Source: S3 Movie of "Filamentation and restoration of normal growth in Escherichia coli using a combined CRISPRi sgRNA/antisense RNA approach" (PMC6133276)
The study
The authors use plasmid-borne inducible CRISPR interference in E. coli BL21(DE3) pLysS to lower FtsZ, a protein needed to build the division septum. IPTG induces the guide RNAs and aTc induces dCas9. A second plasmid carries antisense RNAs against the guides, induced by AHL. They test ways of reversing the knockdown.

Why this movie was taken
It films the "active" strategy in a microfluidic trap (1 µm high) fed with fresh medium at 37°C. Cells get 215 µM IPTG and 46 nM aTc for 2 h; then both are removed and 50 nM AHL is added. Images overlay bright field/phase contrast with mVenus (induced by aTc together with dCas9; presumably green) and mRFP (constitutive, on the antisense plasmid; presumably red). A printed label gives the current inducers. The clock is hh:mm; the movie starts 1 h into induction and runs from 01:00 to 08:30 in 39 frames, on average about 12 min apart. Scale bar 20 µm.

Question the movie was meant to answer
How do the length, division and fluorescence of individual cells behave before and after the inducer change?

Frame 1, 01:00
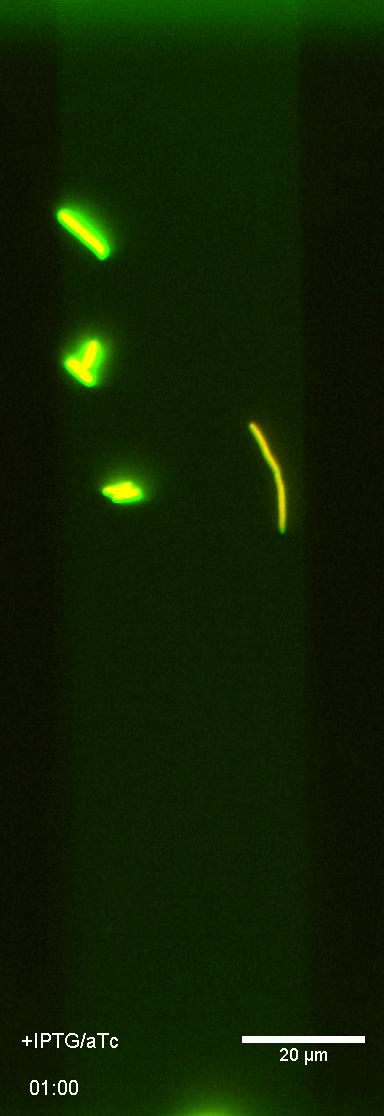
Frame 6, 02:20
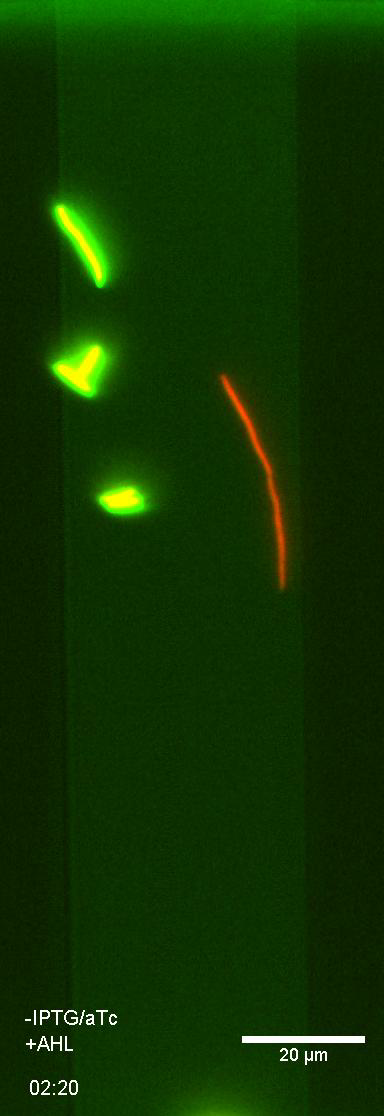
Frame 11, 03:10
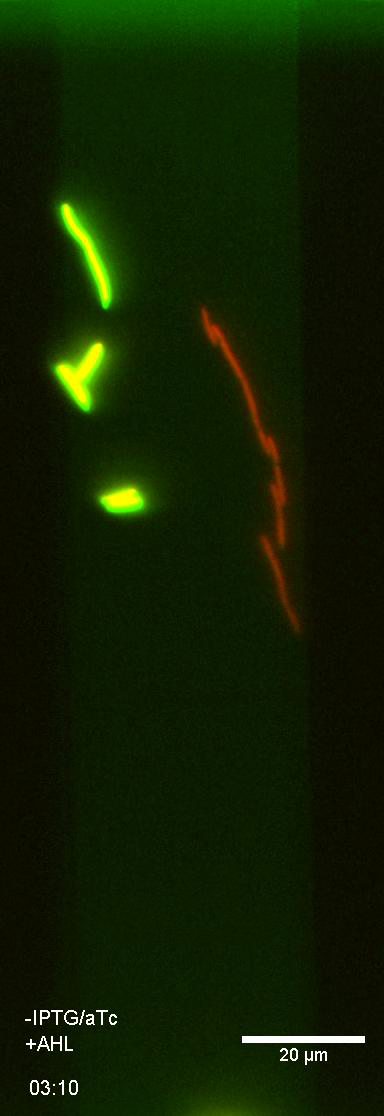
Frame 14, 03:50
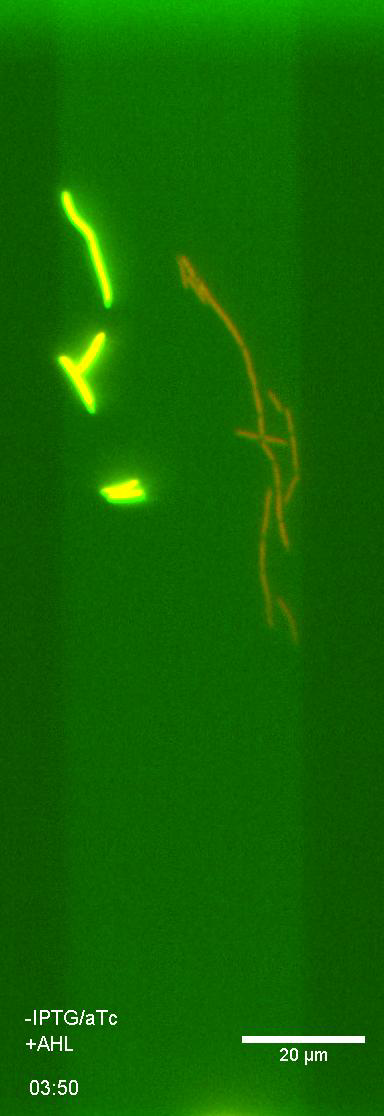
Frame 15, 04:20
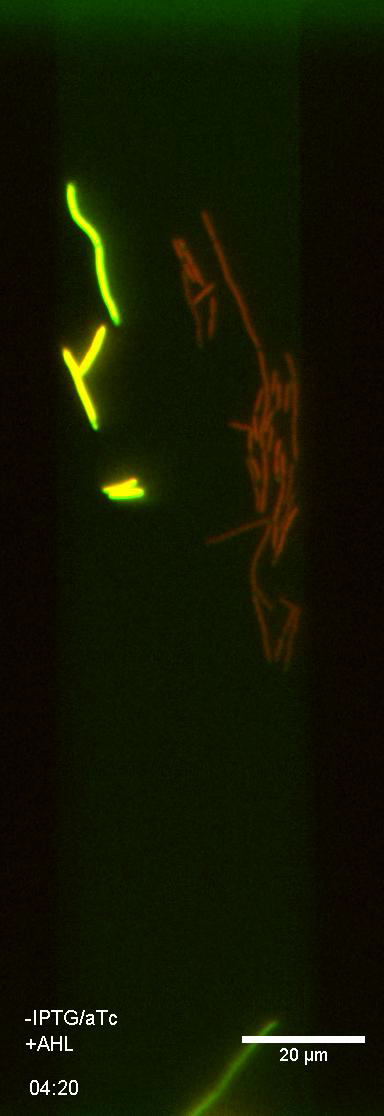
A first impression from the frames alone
Population 'recovery' is mostly the outgrowth of one lightly loaded founder, not reversal in the strongly induced cells. Seen: the one low-mVenus filament breaks up from about 02:50 and its descendants fill nearly the whole trap. The bright founders yield one growing lineage along the wall, one rod with an unparted gap, and cells that barely grow or vanish. Inference: a bulk length or fluorescence measurement of this trap would report fast reversal although most strongly induced founders recovered late or never. Differential growth alone, which selects the cell with least mVenus (and probably least dCas9), could produce much of the apparent reset. The notes describe uneven recovery but do not treat it as a selection effect on how reversal is measured.

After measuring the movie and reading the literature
One dim cell repopulates the trap; already reported
In one trap, one weakly induced filament out of about six or seven starting cells divided first and its offspring became most of the cells that could be followed; the source paper already reports such low-signal fast dividers and warns that outgrowth makes recovery look better than it is.

What cannot be tested comes first: cells overlap after about 05:30, dCas9 and plasmid copy number are not imaged, and there is no second active movie. What follows is one event in one trap.

The first reader saw correctly. Of about six or seven founders, one carries far less mVenus: at 01:00 its unsaturated halo is 4-7 times weaker in green but only 1.5-2 times weaker in red. It lengthens faster, doubling in about 79 min against about 130 min for the upper bright rod. It shows gaps by 02:50, fifty minutes after the medium change, and pieces separate by 03:00. The crowd spreads from it and holds 71% of the cell area at 05:30; area then keeps doubling about every 52 min, which one lineage can supply. A few incomers are possible.

The bright founders mostly fail. The upper rod stalls at 25-28 um with an unparted gap, one of the T-shaped pair vanishes, and the low clump barely grows. But one of five or six resumes fast growth after 05:40, doubling in about 49 min. So strong induction delayed that founder and did not doom it.

The claim that selection favours the least loaded cell is narrower than written. In the passive movie, S4, the dimmer and faster filaments leave or vanish, and the slowest, brightest founder refills the trap. S8 Fig shows passive dividers scattered through the mVenus range. Traps are open at both ends, so retention matters too. Low mVenus is also partly a result of fast growth, and the dim cell's green fell too sharply between 01:30 and 02:00 for dilution alone, so mVenus is an uncertain measure of dose. The paper states that inducers did not slow bulk growth (S6).

The main points are already in the paper. Fig 5A sets 35 dividing cells against 1100 with AHL. S10 Fig puts fast responders in the low-mVenus tail, within the usual mRFP range, and the authors assume low CRISPRi-plasmid copy number. They warn that bulk measurements count daughters of restored cells and overestimate switching when the restored state is fitter, 'which is the case here'. S5 Fig even shows a minority population becoming the main one in culture, though with inducers kept.

In tCRISPRi, with chromosomal dCas9 against ftsZ, all cells resumed division. That fits a role for plasmid variation but does not prove it.

Conclusion: a real observation and a sound warning, both in print in the source paper. Only the founder-by-founder account of this trap is added.

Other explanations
1. Growth dilution: the dim founder grows faster (79 against 130 min), so low reporter is partly a result of growth. For: mRFP is lower too; S4 filaments dim as they lengthen. Against: larger deficit in mVenus than in mRFP, and S10A. About 25% as main cause; contributes anyway.
2. Reversal works in all, only later in bright cells. For: 1 of 5-6 bright founders resumes fast growth; in bulk, FtsZ protein is higher with AHL than without (S3 Fig B), although bulk cannot separate reversal from outgrowth. Against: the upper rod stalls and others vanish. True of one founder.
3. Trap retention decides the winner: traps are open at both ends (S4 Fig); strong in S4 Movie, minor here.
4. Immigration: not needed by the growth rate, not excluded after 05:30; about 10% as a major source.
5. Display artefact: cannot make division times differ; about 3%.

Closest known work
Nearest: PMC6133276, the source (opened): the low-mVenus fast dividers, their rarity and the overestimation warning are all there; it does not trace this trap founder by founder, and that tracing is all that is left as new. PMC5171832, tCRISPRi (opened): chromosomal dCas9 against ftsZ; filamenting subpopulation at low induction, but all cells resume division after inducer removal; no plasmid variation. PMC11269670 (opened): cells that lose plasmid burden by mutation take over; here presumably a difference of expression or copy number. PMC9896880 (not opened, abstract only): phenotypic selection of expression states in E. coli.

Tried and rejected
MVenus dose of bright founders: saturated, only halo ratios possible. Lineage counts after 05:30: not possible. Needed tests not runnable: direct dCas9 or plasmid copy number, the same trap without AHL, many founders without crowding. Sharp green loss in the dim filament from 01:30 to 02:00 (129 to 46 on the skeleton while length rose 28.7 to 33.2 um): too large for dilution, neighbouring halos did not fall; it spans the medium change and a 30-min gap, and bleaching is not excluded; cause unknown and it weakens reading mVenus as a simple stable measure of dose. S5 low-mRFP take-over in bulk differs from Fig 5C, where mRFP is high again after 9 h; S5 keeps the inducers, so it does not test this movie. Immigrant origin: not required by the area doubling.

